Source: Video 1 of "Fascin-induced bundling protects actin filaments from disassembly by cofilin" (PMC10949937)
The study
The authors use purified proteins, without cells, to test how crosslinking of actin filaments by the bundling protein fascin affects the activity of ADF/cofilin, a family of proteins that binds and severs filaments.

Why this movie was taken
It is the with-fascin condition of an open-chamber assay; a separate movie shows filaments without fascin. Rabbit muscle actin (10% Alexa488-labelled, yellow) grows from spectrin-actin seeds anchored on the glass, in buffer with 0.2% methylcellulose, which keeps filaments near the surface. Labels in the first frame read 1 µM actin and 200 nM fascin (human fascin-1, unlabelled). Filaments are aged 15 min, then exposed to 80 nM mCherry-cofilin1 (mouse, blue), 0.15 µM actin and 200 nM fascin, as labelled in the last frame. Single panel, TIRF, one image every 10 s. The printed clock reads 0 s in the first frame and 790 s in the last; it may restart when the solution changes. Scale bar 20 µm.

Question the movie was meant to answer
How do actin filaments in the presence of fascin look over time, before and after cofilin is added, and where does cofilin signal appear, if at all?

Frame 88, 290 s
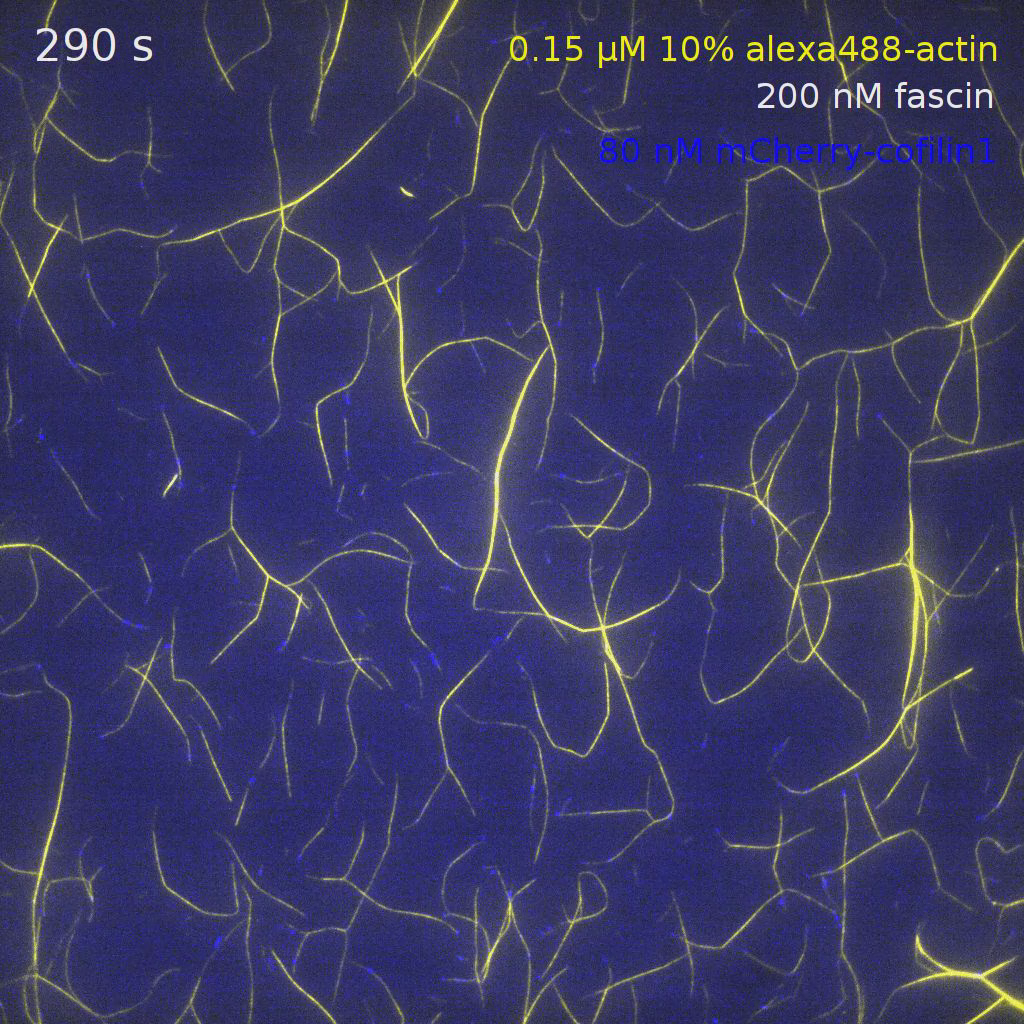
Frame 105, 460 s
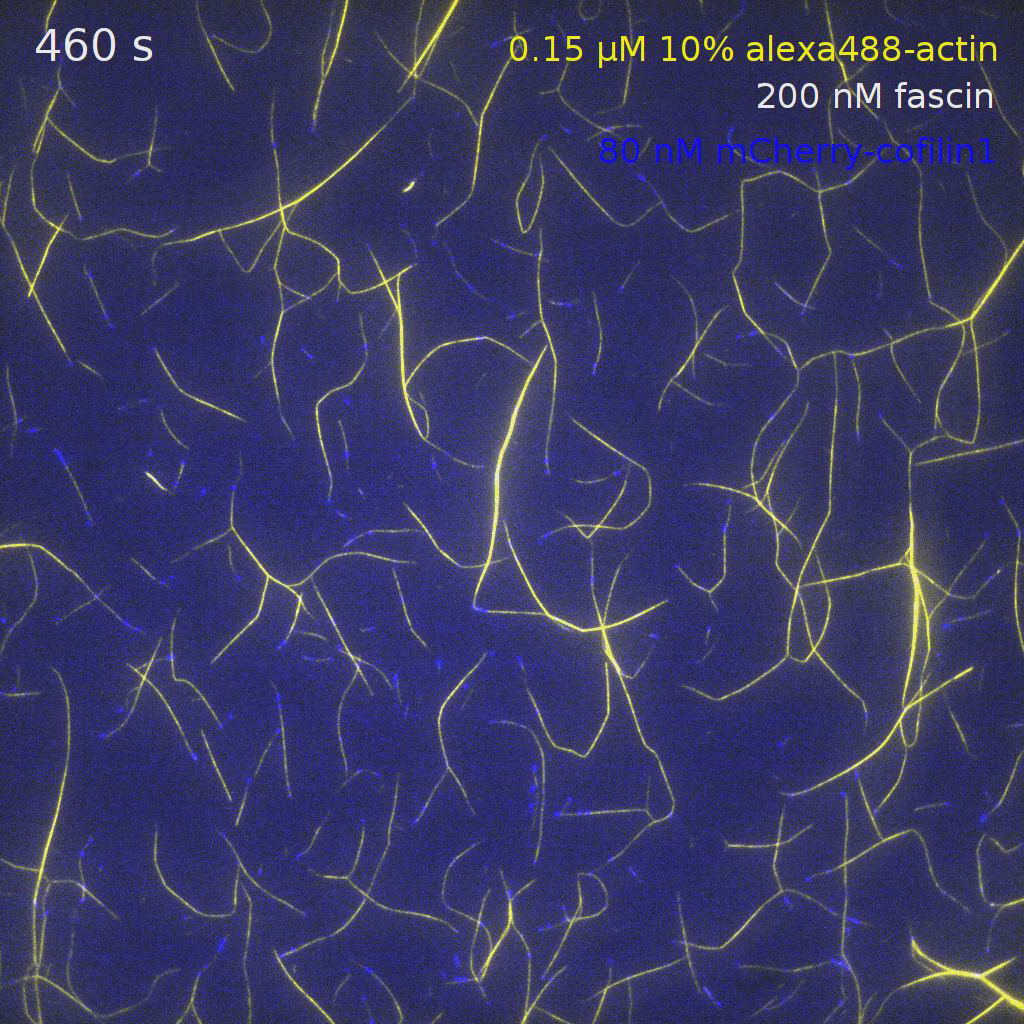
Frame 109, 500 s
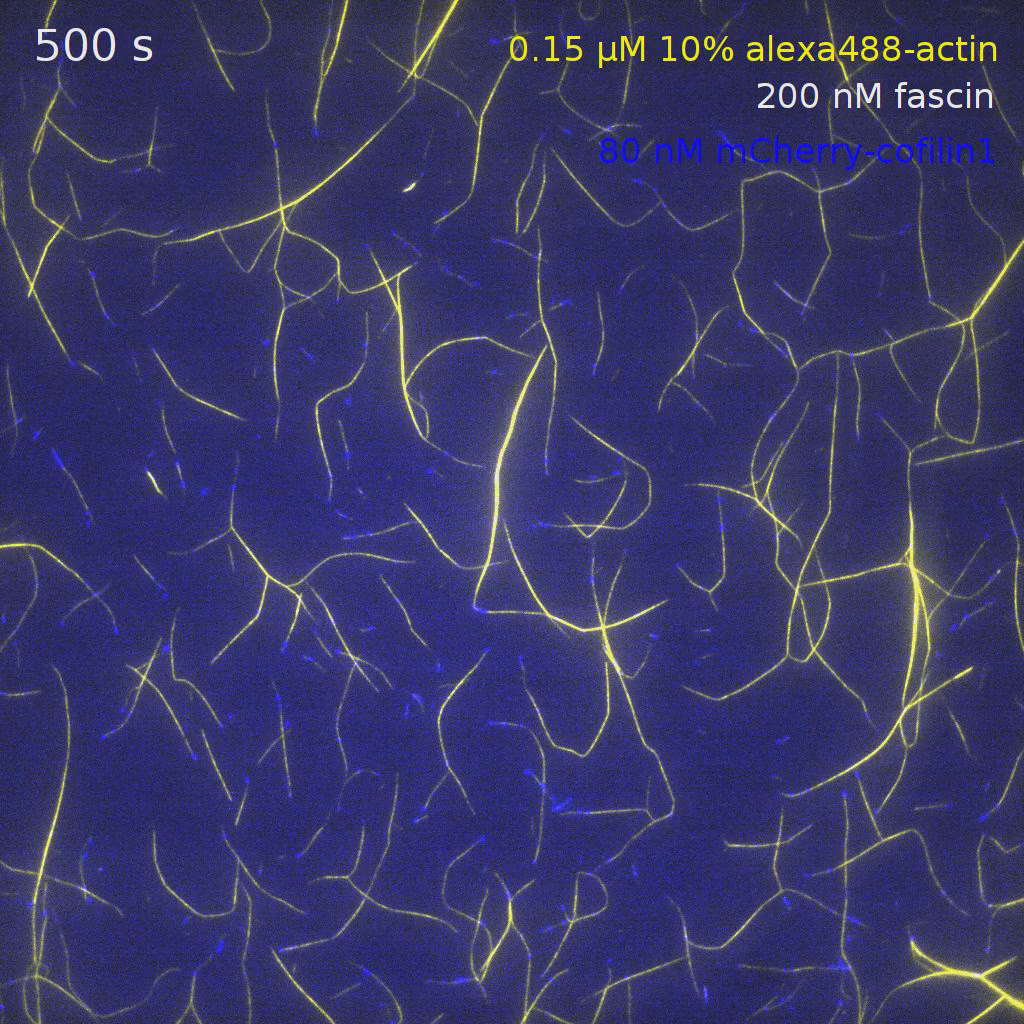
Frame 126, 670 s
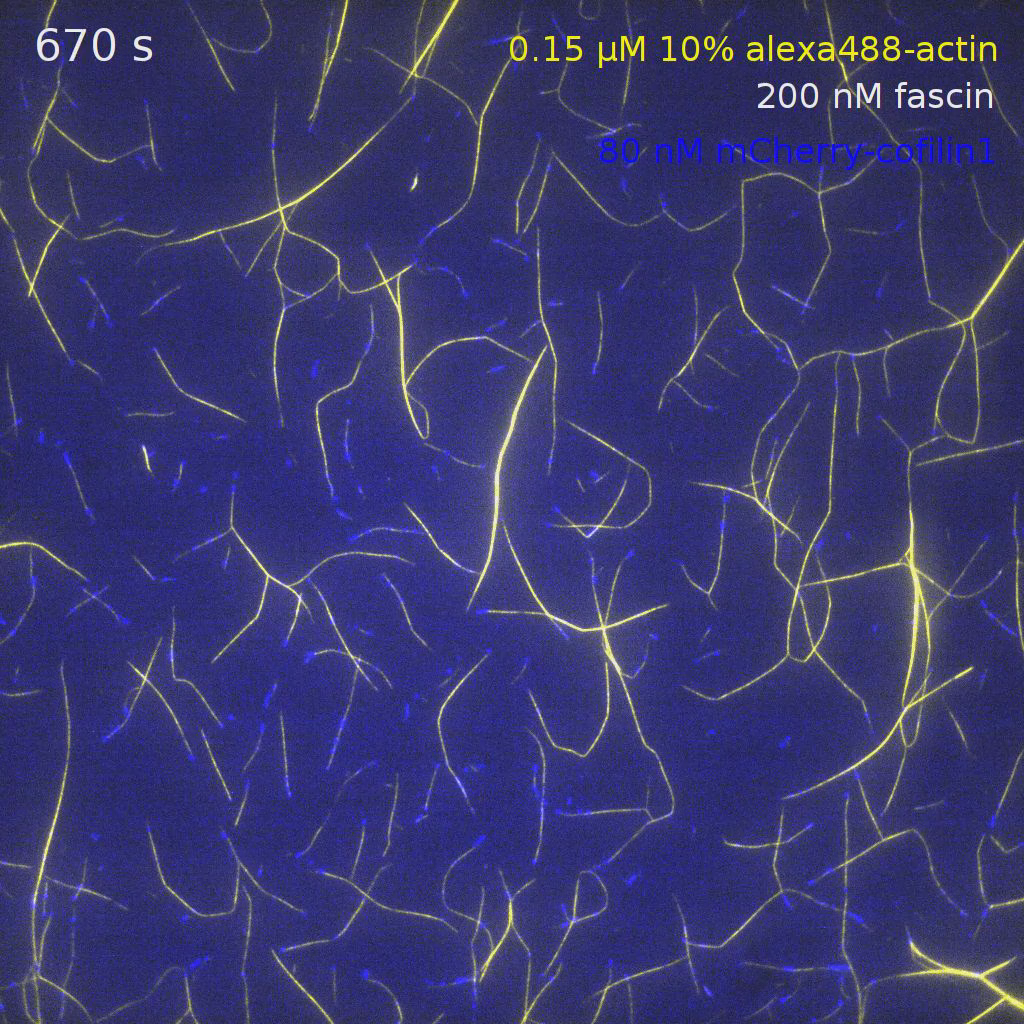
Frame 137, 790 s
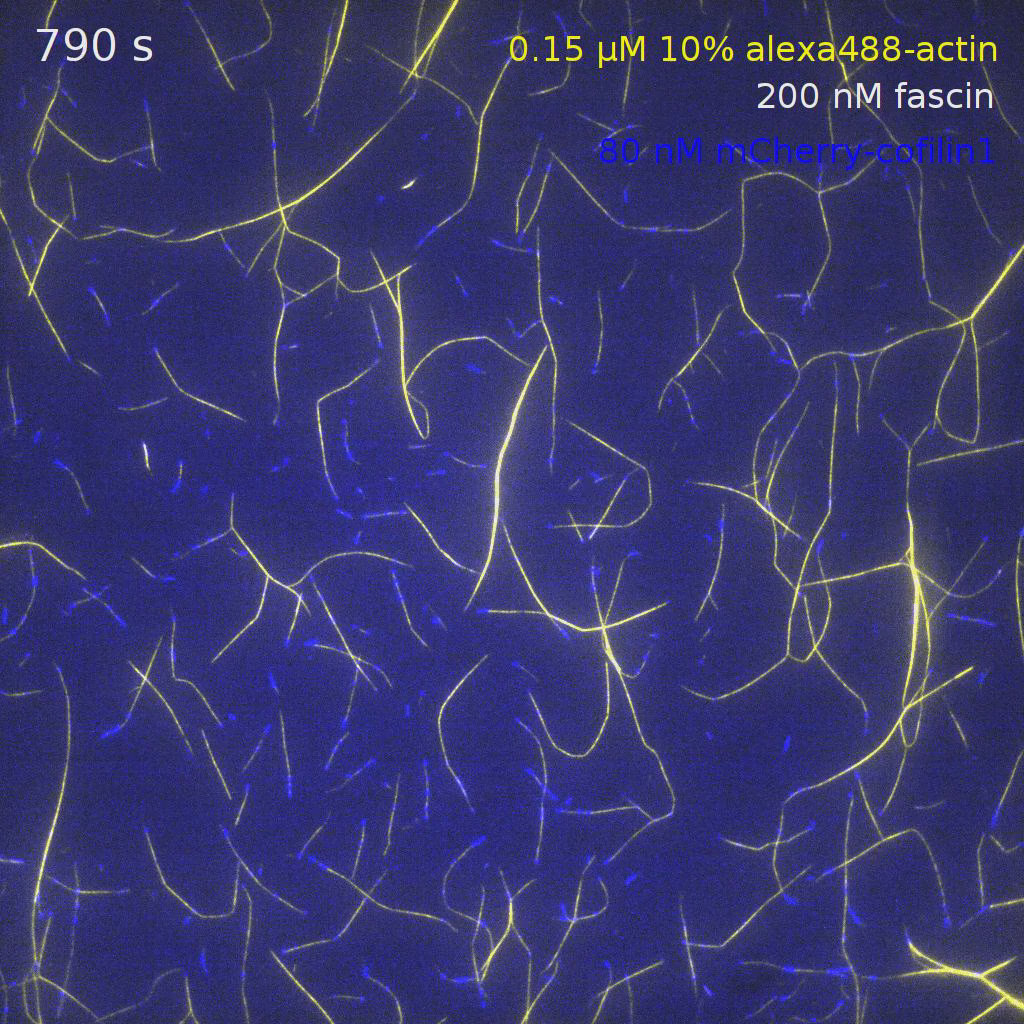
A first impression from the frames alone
Cofilin patches on the bundle stay in place, strengthen and partly merge while the shaft stays continuous. The first patch appears at about 270-280 s, more than 200 s after the first patches on thin filaments, although a bundle offers many more binding sites per length. Once present, patches hold position and intensify, and more appear near existing ones until much of the shaft is marked by 790 s. Late onset followed by local accumulation suggests that the first domain is the hard step and that it then favours cofilin on neighbouring filaments of the same bundle. Locally shed fascin or a transmitted change in helical twist could do this. Cofilin lowering filament twist is established; transfer between crosslinked filaments is my inference. Capture of a cofilin-bearing fragment remains a rival for the first patch.

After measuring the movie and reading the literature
First bright cofilin patch was carried onto bundle
In one traced event, the first bright spot of the filament-cutting protein cofilin on a thick actin bundle came from outside: a thin filament already carrying the spot broke just above it, and its loose end lay down on the bundle.

Where the first cofilin on a thick fascin bundle comes from matters, because the source paper finds that starting a cluster there is the slow step. The first reader saw late, stationary, growing patches on the central bundle and proposed a rare first initiation that then helps neighbouring filaments.

The patches are there. Blue signal along the shaft is near zero when cofilin is added, then forms about seven fixed peaks and slowly fills the gaps, while actin hardly changes. Two behaviours are mixed. The brightest early patch appears as a step at 260-280 s and then barely grows for 500 s. The other five patches fitted are better described as ramps starting at about 110-170 s, one only narrowly. The reader's late onset is the onset of one step, not of all cofilin on the shaft.

That step has a visible source. A thin filament beside the bundle carried a stationary cofilin spot from about 80-110 s. By 250 s it was broken just above the spot. The free piece swung to the bundle and merged. The spot swung with it, was lost for one frame, and reappeared on the shaft at the same height with its distance from the fork kept, about 65 pixels. Two measurements temper this: a weak shaft signal was already present nearby, and the new patch is somewhat brighter than that signal plus the spot, so some local binding is possible. A loose fragment probably landed close by at 430 s. Other cofilin steps in the field showed no docking when checked, so one traced and one probable event do not make a general rule.

What cut the filament and what docked it are inferred, not tested. Help to neighbours cannot be decided here. The imported patch stays flat and no patch exceeds the range of clusters on thin filaments, but gain is highest 20-30 pixels away, where a flickering branch tip contributes. None of this contradicts the paper's cooperativity, measured on two-filament bundles in flow.

The paper shows this bundle in Fig. 1A and the same assay in Fig. S1; capture was not found in the text searched. Uptake of severed filaments by bundles is known for fimbrin with Adf1, and fascin zippering is known. What remains is modest: one traced import of a cofilin domain onto a fascin bundle, and a caution that such imports can be taken for initiation. Raw two-channel data at faster frame rate, with labelled donor filaments, would show how often it happens.

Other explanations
1. Rare on-bundle initiation, then spread to neighbours by twist transfer or fascin loss (first reader). For: the source paper measured this on two-filament bundles; weak signal was present near the site before docking; gain after 300 s is highest at 20-30 px (23.1), though that zone includes the branch-tip spot. Against: external origin traced, 500 s plateau, no patch brighter than one decorated filament, low gain at 0-6 px (5.8), which could also mean a domain already full. As sole cause of the first bright patch about 5%; as a contributor to the later ramps about 25%.
2. Freely diffusing decorated fragment. Not for the 270 s patch, whose filament was tethered. A short actin piece near (515,485) at 420 s touches the bundle at 430 s as a step appears at (498,467), with a cofilin spot beside the bundle at 410 s: about 65%, since the actin and cofilin were not seen together in one frame.
3. Codec or display artefact. Against: persists across frames of large change, near zero at 0 s, matches an independent actin movement. Under 3%.
4. On-bundle initiation coinciding with docking. Needs the thin-filament spot to vanish at the same moment. About 2%.
5. Rising background or illumination. Cannot make local steps; background was subtracted locally.

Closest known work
Nearest: PMC5404920 (opened), fission yeast fimbrin and Adf1 in TIRF: 'Severed filaments were quickly incorporated into nearby bundles', enlarging them. Same: bundles take up severed filaments. Left as new: fascin instead of fimbrin, and one cofilin domain traced from a thin filament to a bundle; the passages read do not trace a domain. PMC9479110 (opened): fascin makes filaments 'zipper' together (citing Breitsprecher 2011) and bundles expand by adding filaments; no cofilin-bearing filaments in the passages read. PMC10949937 (source, opened): slow initiation and cooperativity; capture not found. PMC9068697 (abstract only): filopodial filaments switch between fascin-linked and cofilin-decorated states. PMC11096848 (commentary): not available.

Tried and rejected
Capture as a general cause of steps: not supported. A scan for persistent cofilin steps on thick actin gave 9 detections. Three (250, 260, 340 s) belong to the docked filament and its branch tip; one (410 s, y 467) is the probable fragment; three viewed (right bundle 290 s, (615,664), (600,629)) showed no clear docking; two on the right bundle (440, 670 s) were not inspected. Actin thickening on the right bundle at 250-260 s came with only weak cofilin and is not counted. Artefacts: no bleed-through, saturation or field-wide jump. Spread from the first patch: gain after 300 s by distance 5.8 (0-6 px), 13.8, 15.7, 23.1 (20-30), 19.8, 19.4, 16.1 (60-80); no clean decay, one bundle, no permutation test. Brightness above one filament: not seen, but filaments higher in a bundle may look dimmer in TIRF. Branch separation v spot brightness: r = -0.56 over 22 frames, crude measure.

